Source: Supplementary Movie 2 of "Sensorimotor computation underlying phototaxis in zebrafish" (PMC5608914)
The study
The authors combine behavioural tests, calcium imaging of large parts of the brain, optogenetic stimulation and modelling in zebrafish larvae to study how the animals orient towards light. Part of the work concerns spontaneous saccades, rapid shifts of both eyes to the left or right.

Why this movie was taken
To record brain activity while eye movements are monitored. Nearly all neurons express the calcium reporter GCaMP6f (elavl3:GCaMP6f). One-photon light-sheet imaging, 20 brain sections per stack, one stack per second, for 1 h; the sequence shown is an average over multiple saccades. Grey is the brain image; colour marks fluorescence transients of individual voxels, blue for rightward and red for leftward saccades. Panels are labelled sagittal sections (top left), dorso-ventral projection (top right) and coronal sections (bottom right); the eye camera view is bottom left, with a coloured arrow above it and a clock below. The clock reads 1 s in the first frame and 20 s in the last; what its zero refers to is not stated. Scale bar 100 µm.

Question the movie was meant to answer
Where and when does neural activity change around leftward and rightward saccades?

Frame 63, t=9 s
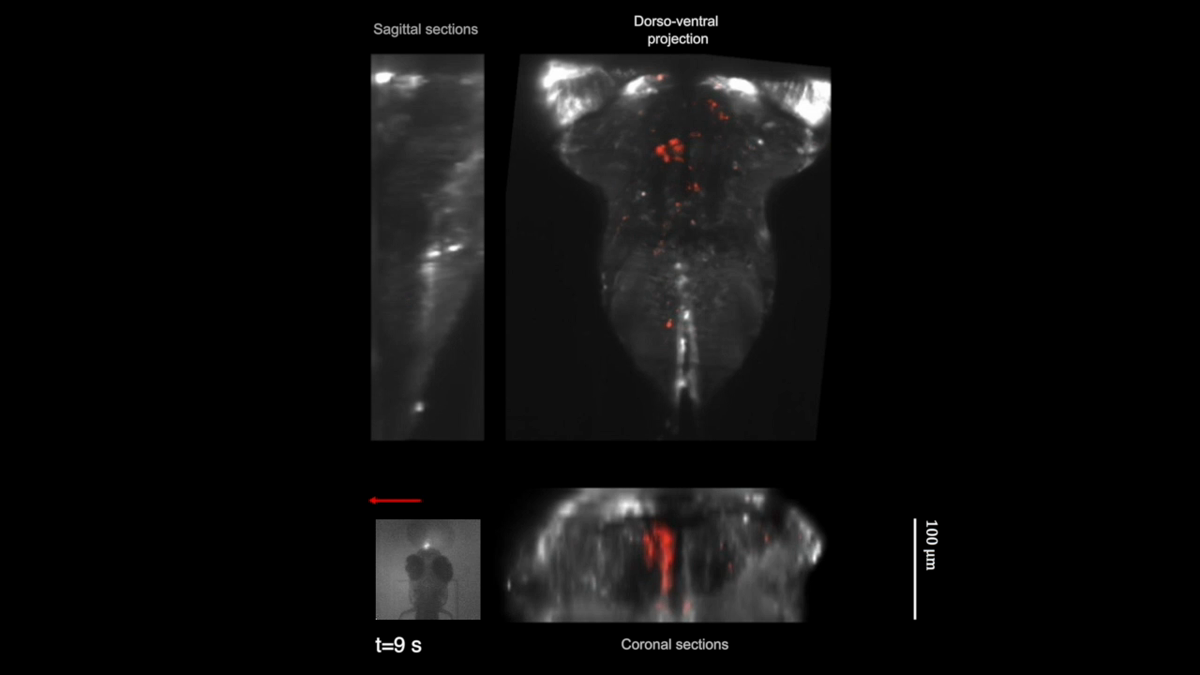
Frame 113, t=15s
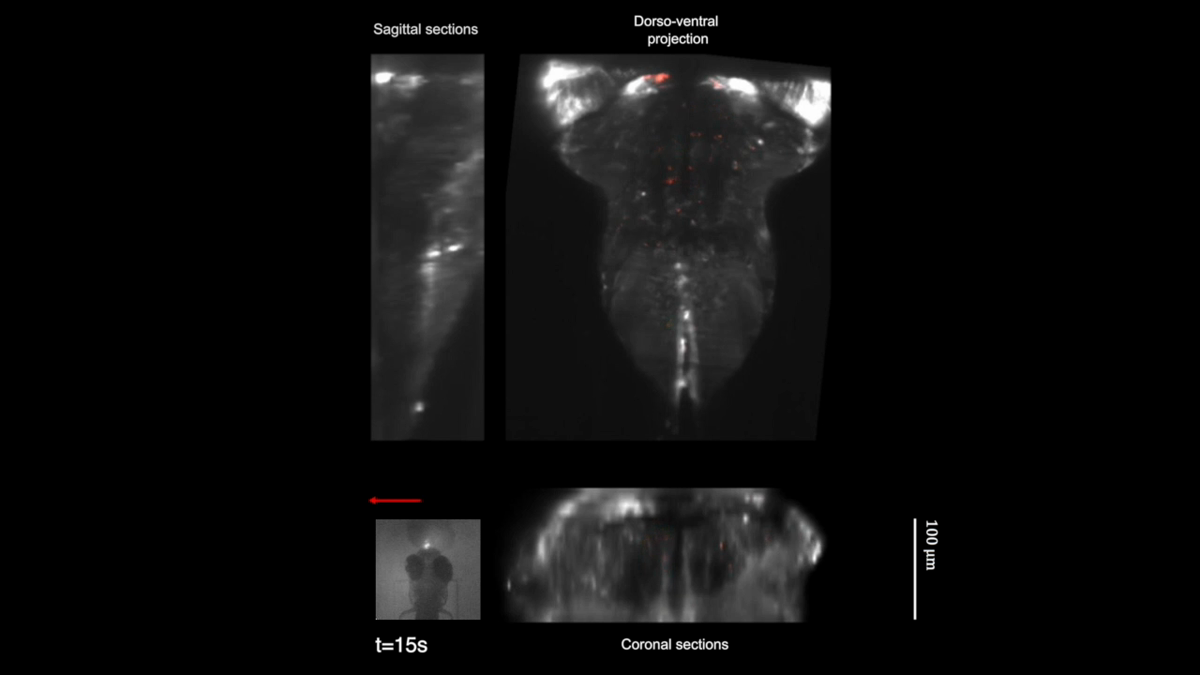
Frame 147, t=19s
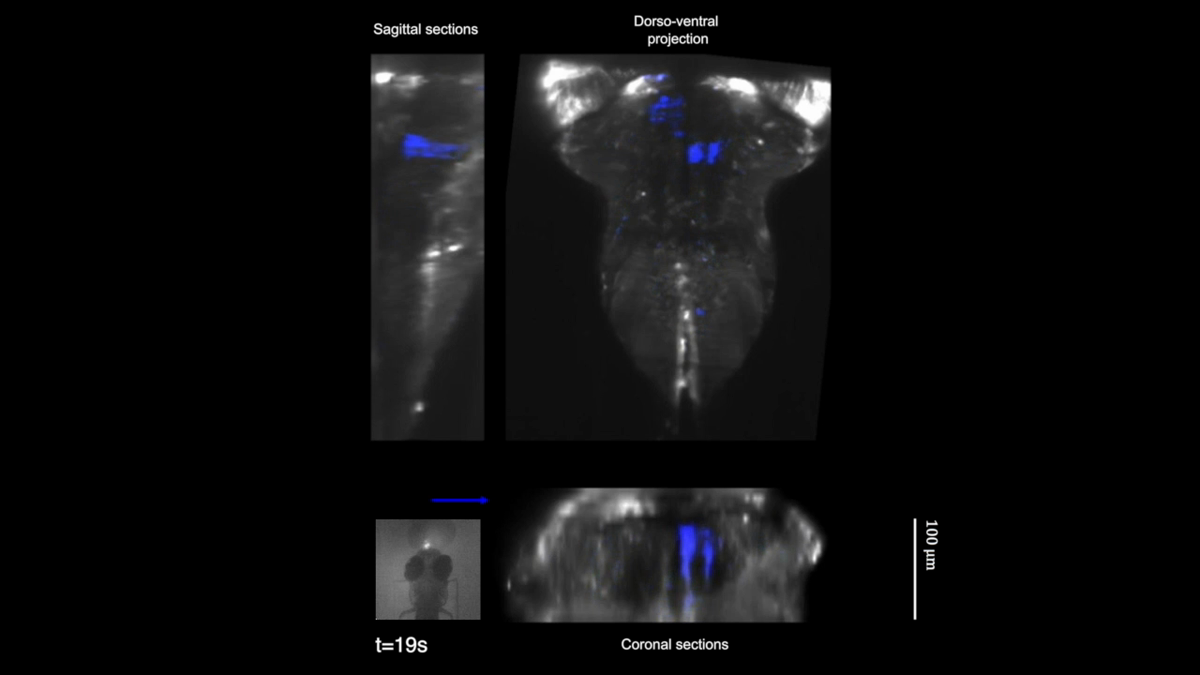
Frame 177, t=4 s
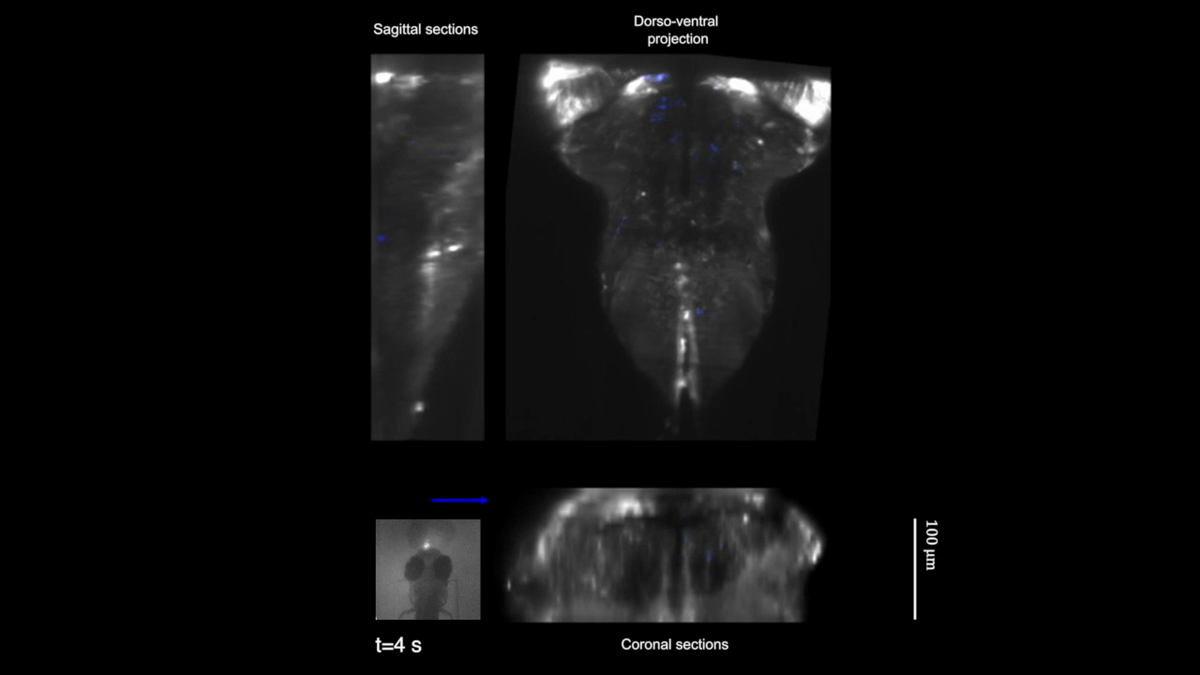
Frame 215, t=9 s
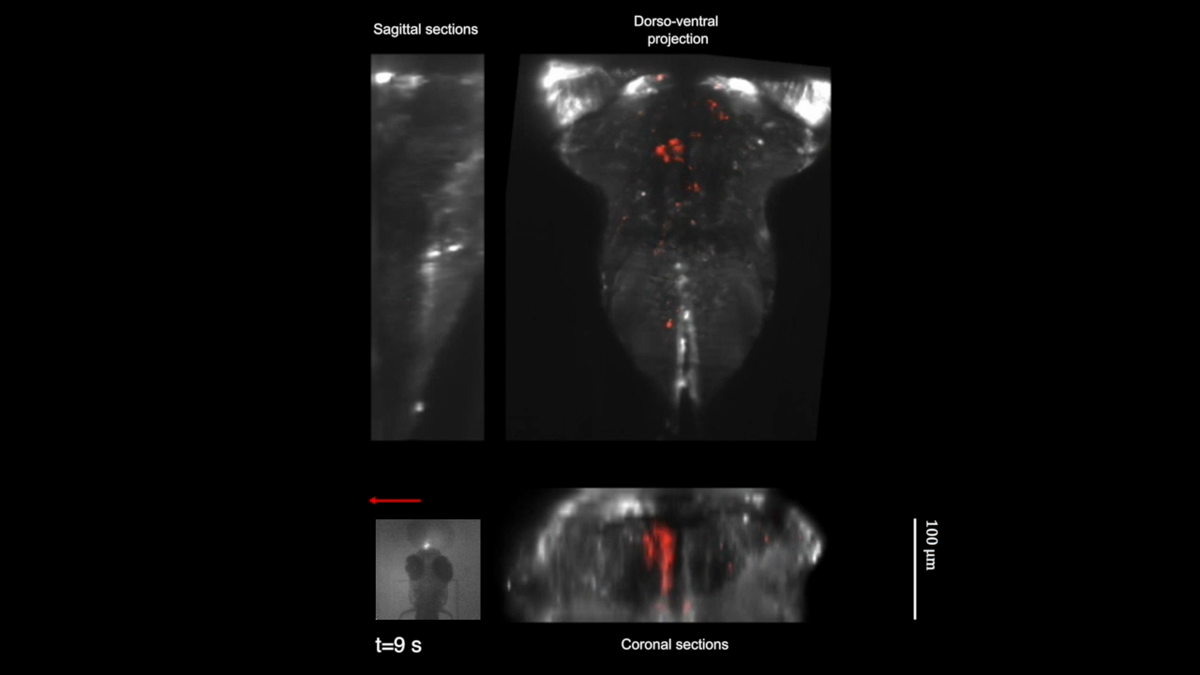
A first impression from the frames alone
A left near-midline group brightens before the rightward saccade, while the arrow still points left. Seen: from about 13 s, as the left column empties, this group brightens while still marked as leftward. The same site is active at the 16 s rightward switch. Known: contraversive pre-saccadic ramping neurons near the midline are reported elsewhere (PMC8260785). Inference: the group could time or help trigger the next saccade. Averaging unequal intervals could smear the next burst backward, and all passes replay one averaged cycle.

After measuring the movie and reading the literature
Small paired brain groups brighten before gaze flips
In one averaged recording from a zebrafish larva, a small patch of hindbrain just left of the midline brightens over about three imaging steps before the eyes jump right, and a weaker mirror-image patch brightens before they jump left, resembling "pre-saccadic" neurons mapped in a later paper.

The decisive tests could not be run: single trials, several fish and silencing are not in this movie. It holds one averaged left-right gaze cycle from one recording, replayed thirteen times.

Within that cycle the first reader's sighting is real. A spot about 16 um left of the midline and 28 um behind the rostral column is dark through most of the leftward fixation, reads 7, 11 and 22 units in the last three states, then bursts at the rightward saccade (55, 31) and decays. The eye view does not change before the switch.

The reader worried that averaging unequal fixations could smear the next burst backwards. Smear should reach every site locked to that saccade, yet the generator area reads 0.0 beforehand and 104 at the saccade. Of 11 burst clusters, 1 has a pre/burst ratio above 0.1 (0.21); nine are flat. A display floor could hide a faint smear, but not one of this size.

Symmetry gives a second test. The mirror position on the right rises before the LEFTWARD saccade (0.7, 2.7, 5.8), then bursts at 33-35. On small windows the left site ranks 1 of 45 and the right 1 of 43, although the grids were anchored on these sites.

Several measurements narrow the claim. Only 23% of the left burst patch rises early. The left patch also responds after leftward saccades (22 against 55), so its preference is partial. The left rostral column, which leads saccades to its own side, is second of 43 (0.15). The seven-fish map shows no clear counterpart.

The source paper describes cells active 2-3 s before saccades, but in dorsal rhombomere 7 and ipsiversive. Nothing I examined in the text, Figs 2-4, Supplementary Figs 3-5 or the review passages describes the pair.

The nearest known result is Ramirez and Aksay (2021): saccade-rise neurons near the midline, mostly in rhombomeres 2-6, 58% contraversive, whose ablation delays saccades. They list dense rhombomere 2-3 ramp cells as a difference from Wolf et al.; this movie suggests that such a signal may be present in Wolf's recording.

Seen: a localised pre-saccadic rise at two mirrored sites in one averaged cycle. Inferred: rhombomere, cell identity and the exact lead (2.4-3 s). Untested: timing or triggering, inhibition as the mechanism, single-trial ramps, other fish. The biology is already published with stronger evidence; what remains is a possible reconciliation of two papers.

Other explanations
1) Averaging smear from unequal intervals. Predicts a pre-rise at every saccade-locked site. Against: generator area 0.0 before 104; 9 of 11 clusters flat. For: the movie's averaging rule is not stated and a display floor could hide a faint smear. About 0.06.
2) Planes scanned at different moments of the one-second stack. Could fill the last state, not three. About 0.03.
3) Movement or edge artefact. For: the rostral edge drifts up in both directions. Against: burst and decay like neurons, no bright static structure (grey level 32 and 29 against 41 at the generator), eye view unchanged until the switch. About 0.05.
4) The source paper's long-lead cells. Same 2-3 s lead, but dorsal rhombomere 7 and ipsiversive. About 0.04.
5) Mixed patch: a few early cells beside, or among, cells that burst around both saccades. For: 23% overlap and the left group's post-leftward response. Compatible with SR cells being present, but would weaken the directional claim. About 0.12.
6) Release from inhibition as the left column decays (50, 37, 27, 16, 5, 2 in states 9-14): an untested mechanism, not a competing observation.

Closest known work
NEAREST: PMC8260785 (Ramirez and Aksay 2021; passages opened). Saccade-rise neurons: multi-second ramps, near the midline, mostly rh2-6 and dense in dorsal rh2-3, 58% contraversive; activity predicts saccade time and ablation lengthens fixation. Same: animal, behaviour, lead of seconds, medial site, contraversive direction. Differs: single cells, nuclear sensor, two-photon, many fish; here an averaged overlay from one recording. It lists the rh2-3 ramp cluster as a DIFFERENCE from Wolf et al. Left as new: only that Wolf's own movie seems to contain such a signal as a small mirrored pair. Its Supplementary Fig. 7 (direction map) was not seen and may show such pairing.
PMC5608914 (source; opened): rh7 ipsiversive long-lead cells; different place and direction.
PMC8209155 (passages opened): excluded ramping neurons; contraversive burst cells less frequent and caudal (rh5-7).
PMC4841782 (search abstract only): anterior turning region; not opened.

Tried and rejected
Replayed passes as replicates: rejected. Averaging smear: not supported by the generator control. The rh7 long-lead cells: no comparable ramp found in the caudal hindbrain of the dorso-ventral panel. Depth from the coronal panel: its strongest late rise lay on the right, so no depth obtained. The pair in Movie 3: no distinct contraversive velocity cluster. Three leftward sites with high pre/burst ratios (x167 y118, x135 y218, x128 y230) are FALLING activity, not ramps. Whole-cluster scoring of the right mirror failed because it merges with a large leftward cluster, so windows were used. One control script ran out of memory and was rerun as a check.

